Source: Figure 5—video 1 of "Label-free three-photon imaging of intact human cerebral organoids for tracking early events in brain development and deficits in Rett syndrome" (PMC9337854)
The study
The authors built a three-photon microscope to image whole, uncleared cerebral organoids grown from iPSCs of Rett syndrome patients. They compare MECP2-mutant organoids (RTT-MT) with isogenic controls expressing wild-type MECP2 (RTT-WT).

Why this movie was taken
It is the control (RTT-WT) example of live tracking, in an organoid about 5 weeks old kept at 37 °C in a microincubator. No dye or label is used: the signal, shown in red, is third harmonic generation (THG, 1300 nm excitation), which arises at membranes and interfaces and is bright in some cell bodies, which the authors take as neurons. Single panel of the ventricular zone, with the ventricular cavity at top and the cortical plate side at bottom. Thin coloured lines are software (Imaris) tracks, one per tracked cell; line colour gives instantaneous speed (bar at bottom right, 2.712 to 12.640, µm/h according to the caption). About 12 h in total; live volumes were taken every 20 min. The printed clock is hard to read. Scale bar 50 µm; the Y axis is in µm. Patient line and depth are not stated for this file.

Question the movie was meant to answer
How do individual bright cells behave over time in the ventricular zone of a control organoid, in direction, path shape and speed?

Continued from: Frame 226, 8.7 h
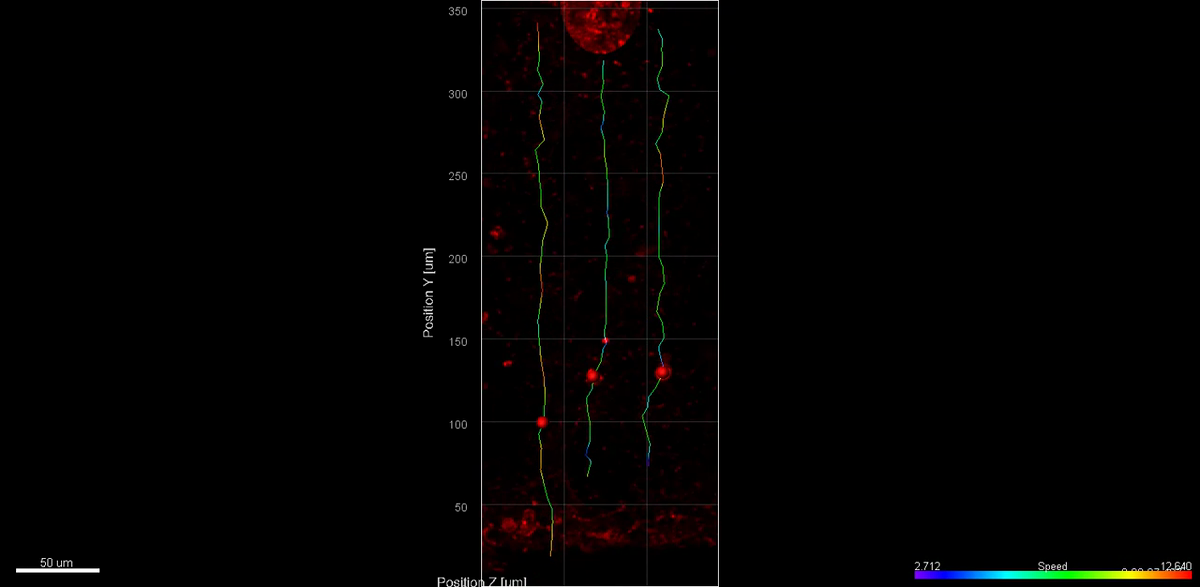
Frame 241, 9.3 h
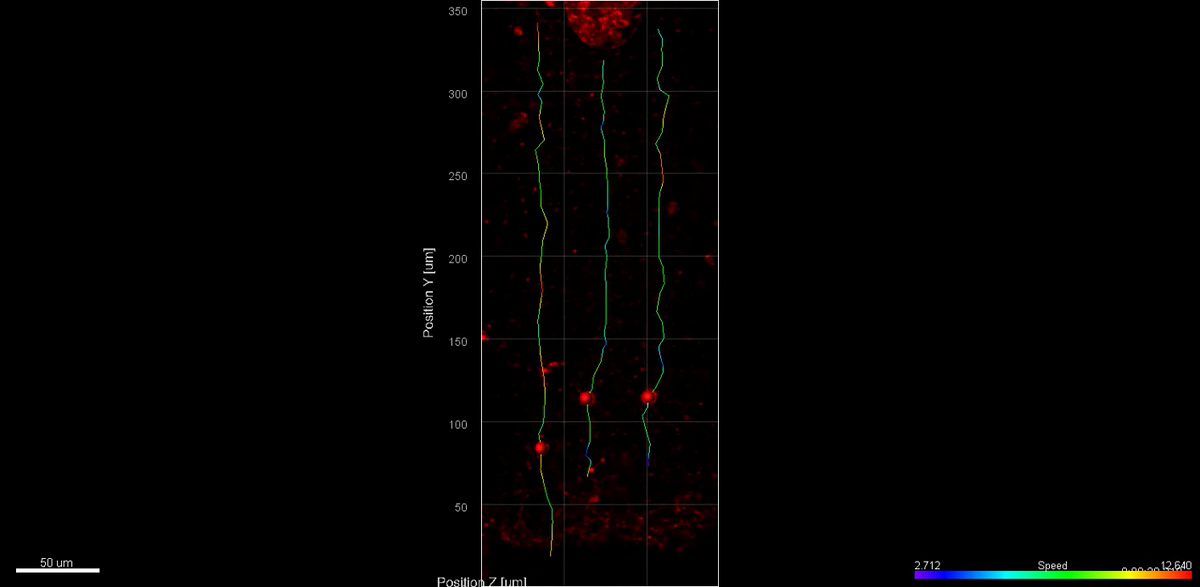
The right cell now picks up after its slow stretch, migrating obliquely toward the cortical plate side and drawing level with the middle cell. It moves about 10 µm along its path in the first image step and about 7 µm in the second, swinging roughly 9 µm toward the middle cell overall. The left cell barely shifts sideways, so rigid tissue drift cannot explain the swing; a bent fibre or a route around neighbours is more likely. The slow-then-faster sequence again permits nucleokinesis, without showing a nucleus being pulled.

The left cell advances about 7 and 8 µm, keeping its lead, while the middle slows from about 8 to 5–6 µm. All then hold still with the speckle, another repeated volume.

A bright rim briefly surrounds the middle marker, supporting real THG signal there, though one volume cannot show a change in shape. The spot behind that cell vanishes in one step, which weakens any reading of it as a trailing process. The cortical-plate band fades patchily, probably through a changed section.

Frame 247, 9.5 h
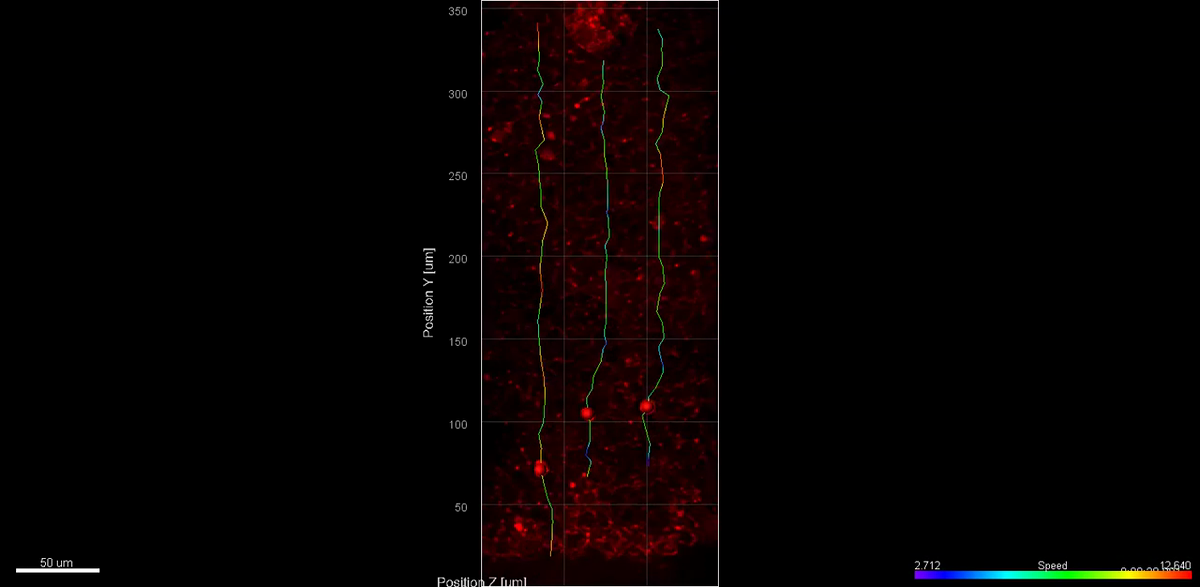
The three cells keep migrating toward the cortical plate side, each at its own pace. In a single image step the left cell jumps about 12 µm after two slower steps of 7–8 µm, the middle recovers from 5–6 to about 9–10 µm, and the right slows again to about 6 µm. The left cell therefore widens its lead to roughly 33–38 µm, which a shared tissue push would not produce. Two cells speeding up while a third slows fits each cell driving its own advance, although no nucleus or leading process is resolved. Sideways movement is slight, so the right cell has stopped swinging toward the middle one.

Ragged THG signal beside the left marker, partly on its trailing side, could be cell body or a neighbour. Speckle brightens several-fold across the whole tissue in this one step, and untracked bright bodies appear near the cortical plate side. The body at the cavity keeps its rounded lower outline and only its internal texture changes. A rise everywhere at once points to a changed section, focus or display level, rather than to cells arriving or the tissue changing.

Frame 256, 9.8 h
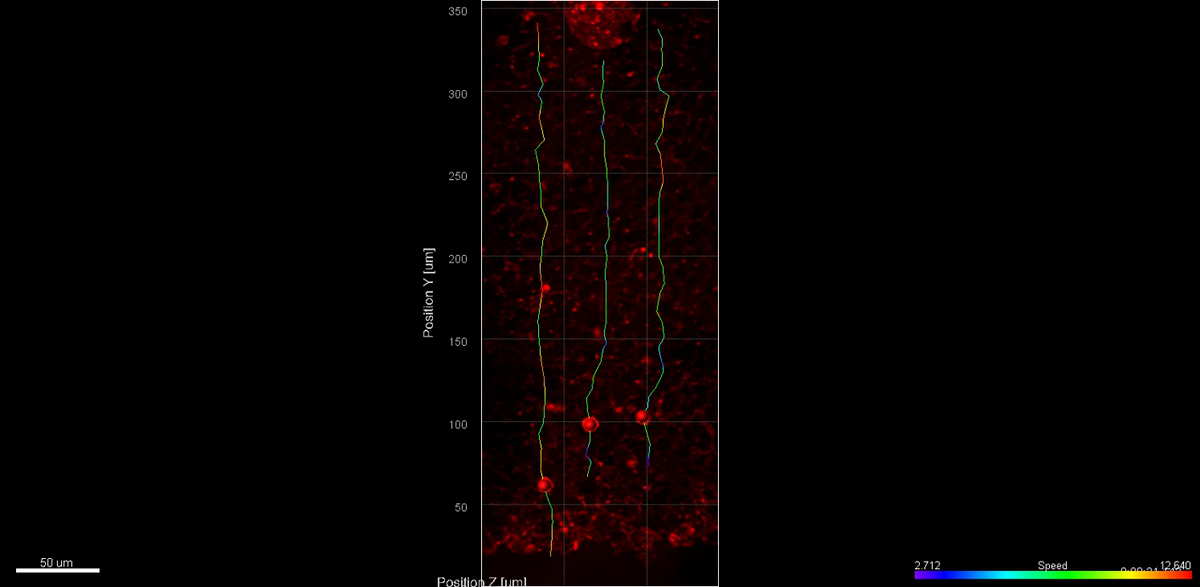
The left cell keeps up its fast run and is closing on the signal-rich band at the cortical plate side. It advances about 10 µm in one image step after the earlier 12 µm, while the middle slows from 9–10 to about 6–7 µm and the right holds near 6–7 µm. Its lead grows to roughly 37–41 µm, so each cell still seems to set its own pace, with the left probably on a straighter or less crowded path. The middle and right cells each slant about 2 µm toward the other, too little to separate steering from tracking error.

Thin THG rims again partly enclose the left and middle markers, as they have on and off around the tracked cells since the first hour. Their recurrence along the moving tracks supports compact, rounded cell bodies about 10 µm across, with no leading process extending ahead. The ragged signal beside the left cell is gone, so it was probably a neighbour or another section. The cavity body keeps its rounded edge and becomes dotted as untracked bodies near the cortical plate side vanish, again favouring a changed section.

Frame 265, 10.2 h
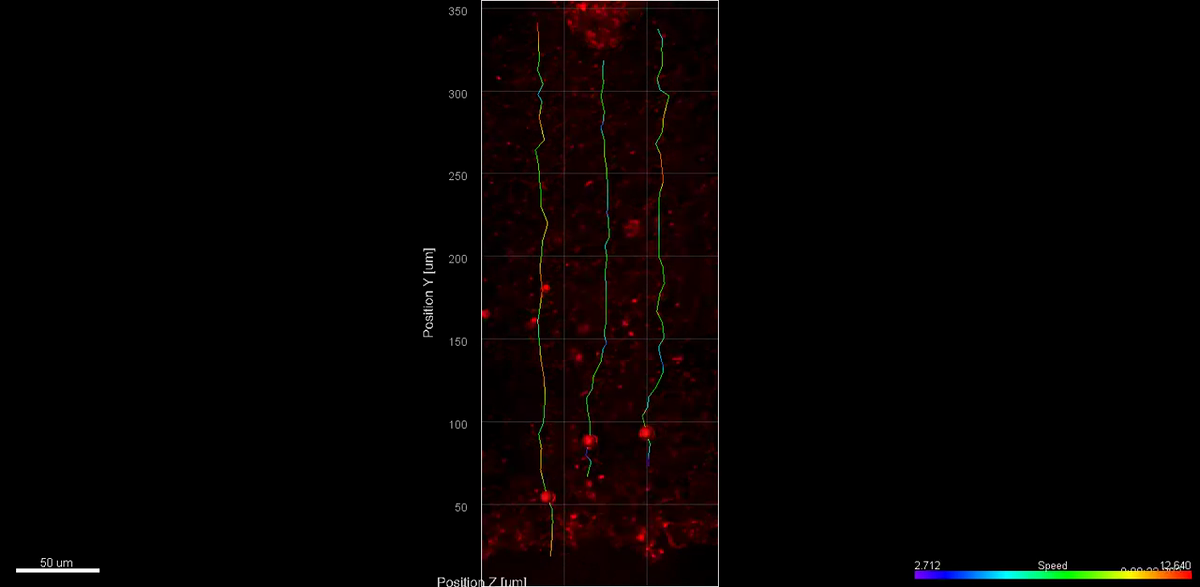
The middle and right cells speed up together, each migrating about 10 µm toward the cortical plate side in one image step, up from 6–7 µm. The left cell eases from about 10 to 7 µm as it reaches the edge of the signal-rich band there, so its lead shrinks slightly to about 34–39 µm. Denser tissue may be slowing it, but it has slowed this much before in open tissue, so one step cannot show that it is stopping. The renewed pace of the other two again permits bouts of nucleokinesis.

An untracked bright body beside the left cell's earlier path keeps its position during this step. If it is the same object, the tissue did not slide with the cells. THG crescents flank the markers, still without a leading process; a few spots ahead of the middle cell have no visible link to it. The surrounding speckle dims and is largely replaced, as expected from a changed section. The final standstill is a repeated volume.

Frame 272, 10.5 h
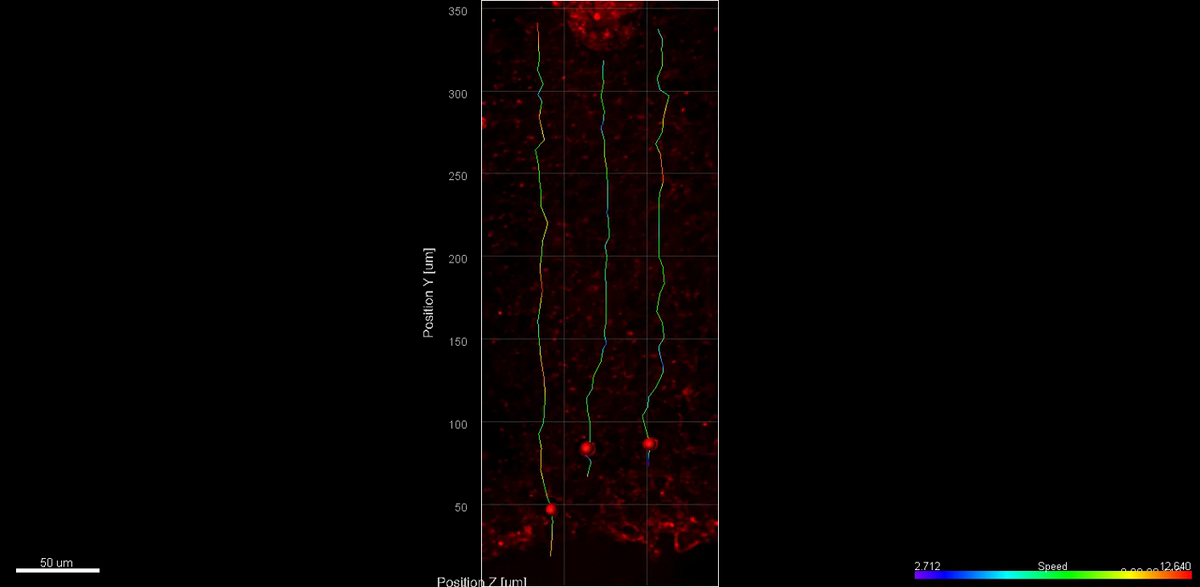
The middle and right cells lose pace after their joint spurt, while the left cell keeps migrating into the edge of the cortical-plate band. In one image step the middle moves about 5 µm and the right about 7 µm along their paths, down from about 10 µm each. The left covers about 8 µm, against 7 before, so the denser tissue has not yet slowed it. Fast-then-slow steps again fit bouts of nucleokinesis. Because the middle and right cells changed pace together twice, a shared local influence such as crowding or a small tissue shift is possible. However, they slant in opposite directions by about 2 µm, close to tracking error.

The spots ahead of the middle cell vanish, which weakens any reading of them as a leading process. The untracked body beside the left path disappears too, so it no longer serves as a reference for tissue sliding. The band now looks like a fine network, perhaps outlines of packed cells or fibres, but the speckle is replaced simultaneously, so a new section is likelier than remodelling.

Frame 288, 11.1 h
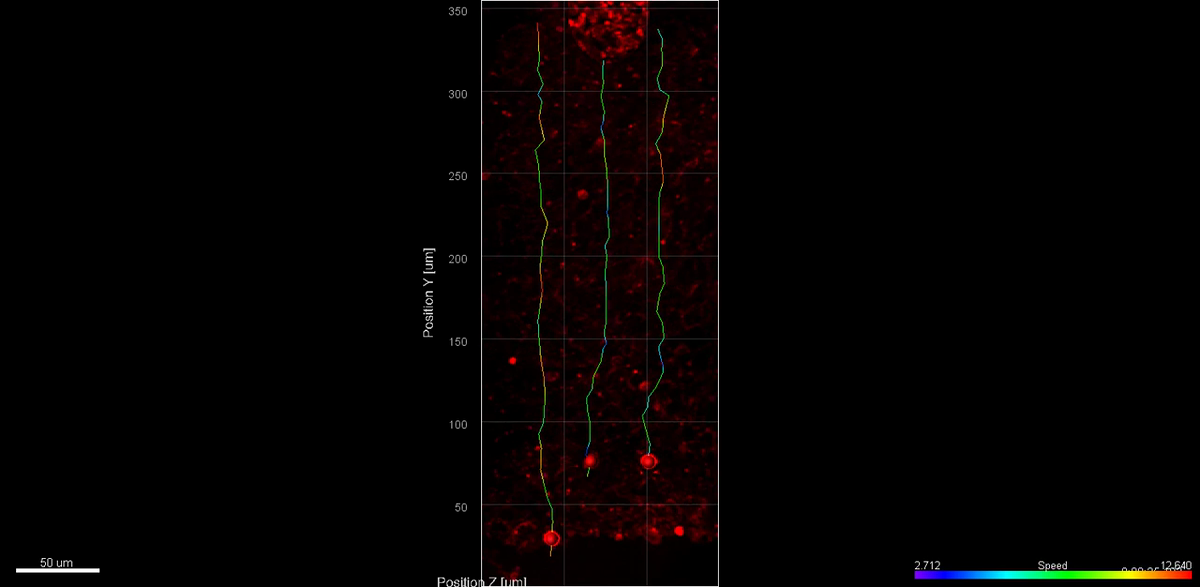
The left cell accelerates through the cortical-plate band while the other two nearly stall short of it. In two image steps the left migrates about 7–8 and then 10 µm, reaching the band's outer part, so denser tissue is not holding it back. Beyond that margin the view is dark, either because the tissue ends there or because it leaves the imaged volume. The middle manages only about 4 µm per step, and the right falls from about 7 to 3–4 µm, among its slowest steps. They are level, now about 47 µm behind the left. Their slowing could be a temporary slow spell, local crowding or the start of settling, but it is too brief to tell.

An untracked bright body in the band keeps its place within 1–2 µm during the left cell's longer step. If it is the same object, this again argues against tissue sliding.

THG rims about 10 µm across enclose the left and right markers in both new volumes, consistent with compact cell bodies, though no leading process is visible. The cavity body breaks into bright clumps around dark gaps as speckle is replaced, probably a changed section.

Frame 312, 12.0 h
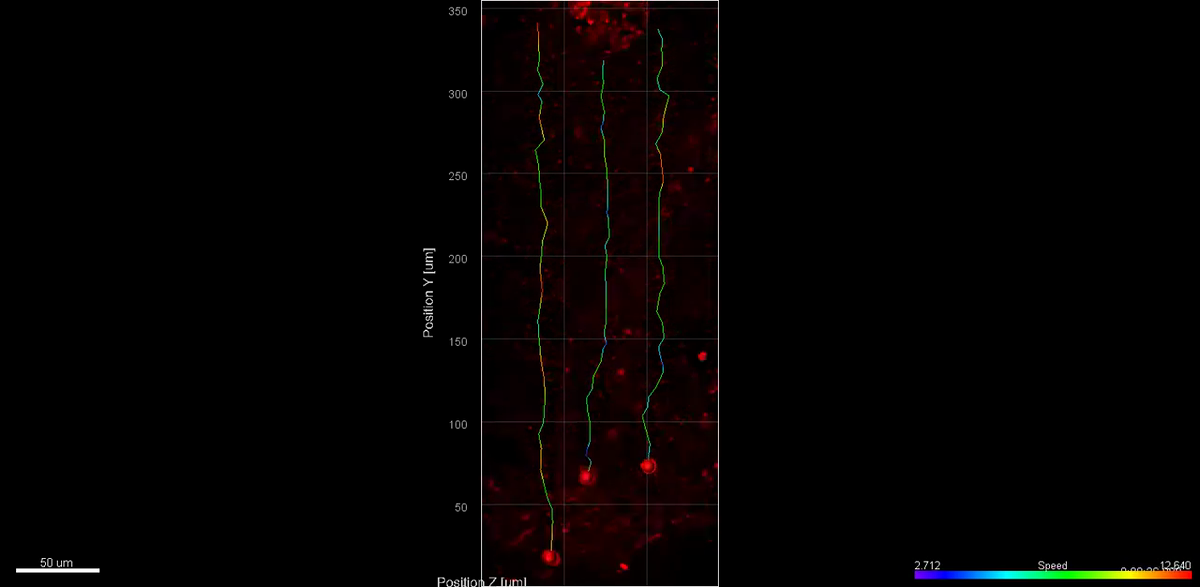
The middle cell escapes its near-stall and the left keeps migrating to, or a few µm past, the outer margin of the cortical-plate band as it last appeared, while the right remains slow. After the previous volume is held on screen for a long time, one final image step carries them about 11 µm (left), 9–10 µm (middle) and only 3 µm (right). The middle cell's slowing was therefore a pause rather than settling. Slow-then-fast pairs like this come no more often than chance ordering of its steps would give, and a 20-min interval may span two or three nuclear steps (PMC2440755), so the pace changes neither show nor exclude nucleokinesis. Rounded THG rims still accompany the markers without a leading process.

Over the movie, the cells end about 320, 250 and 265 µm from their starts, without any step backward: roughly 27, 21 and 22 µm/h. Net distance is 95–97% of path length. These control cells thus travel persistently along nearly straight paths at individually varying speeds, consistent with radial migration on glial fibres that remain unseen. Those averages also exceed the printed scale if read as µm/h.

The cavity body, band and speckle blur or disappear together, so a changed section or focus is likelier than tissue remodelling, and identities still rest on the tracking.

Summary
In this control organoid, three THG-bright cells leave the ventricular end and travel to the cortical plate side, as newborn neurons do along radial glia in developing cortex. From 0 to 2.3 h they set off nearly in parallel, and the middle cell makes its first near-pause. From about 3 to 6 h their paces diverge: the middle cell loses its head start and the left pulls ahead. Near 8–11 h the middle and right cells slow repeatedly and recover, while the left enters the signal-rich cortical-plate band. By 12.0 h the left lies at the band's outer margin or a few µm past it and the others near its inner side. Net travel is about 320, 250 and 265 µm. Unequal, poorly correlated steps beside a fairly stable cavity body favour self-propulsion over tissue drift. Rims of THG about 10 µm across recur around the moving markers, so the tracks follow real bright bodies, but fibres, nuclei and leading processes were not resolved. Speckle was largely replaced between volumes, so cell identity still rests on tracking.

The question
The movie answers this well for three cells. All go from the ventricular end (0.0 h) to the cortical plate side (12.0 h) without a backward step, on nearly straight paths: net distance is 95–97% of path length. Speed varies within and between cells, mostly 4–12 µm per 20-min step, with extremes near 2–3 and 17 µm, averaging about 27, 21 and 22 µm/h. The widening lead at 8.1 and 9.8 h shows individual pacing. The clock counts 36 units, one per volume interval, and track colours match two-step averages in µm per interval, so the printed scale means roughly 8–38 µm/h, not 2.7–12.6 µm/h. In the mutant companion movie, three tracks net only about 100–150 µm and wind more (56–91% straight), in line with the reported difference (PMC10948410), though its field is shorter. Three selected cells per movie limit generality, and neuronal identity and mechanism remain unproven.

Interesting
1. The left cell crosses the cortical-plate band without slowing (10.5–12.0 h), to a margin beyond which the view is dark. It may pass earlier-arrived cells, as in inside-out layering, or simply not have received a stop signal. The crossing is moderately certain, the meaning speculative, and the last step rests on tracking as the band fades. Test with birthdating, longer imaging, and Reelin and layer-marker staining.

2. The middle and right cells both slant about 10 µm toward the left cell at similar depth, at about 8–10 h, while the left stays straight. Bent fibres or local tissue shear could cause this; place and time cannot be separated. Confidence is low to moderate. Test with sparsely labelled glia, fiducial beads and later cells on the same route.

3. The cells show compact rims but no leading process (1.0, 9.8, 12.0 h), and their slow-then-fast steps are no commoner than chance. Cultured cortical neurons make about eight nuclear steps an hour (PMC2440755), so 20-min volumes would average nucleokinesis away; thin processes may also give too little THG, or the cells may not be typical locomoting neurons. Confidence is moderate that the movie cannot decide. Test with sparse membrane, nuclear and DCX labels imaged every 1–2 minutes, with myosin or dynein inhibition.

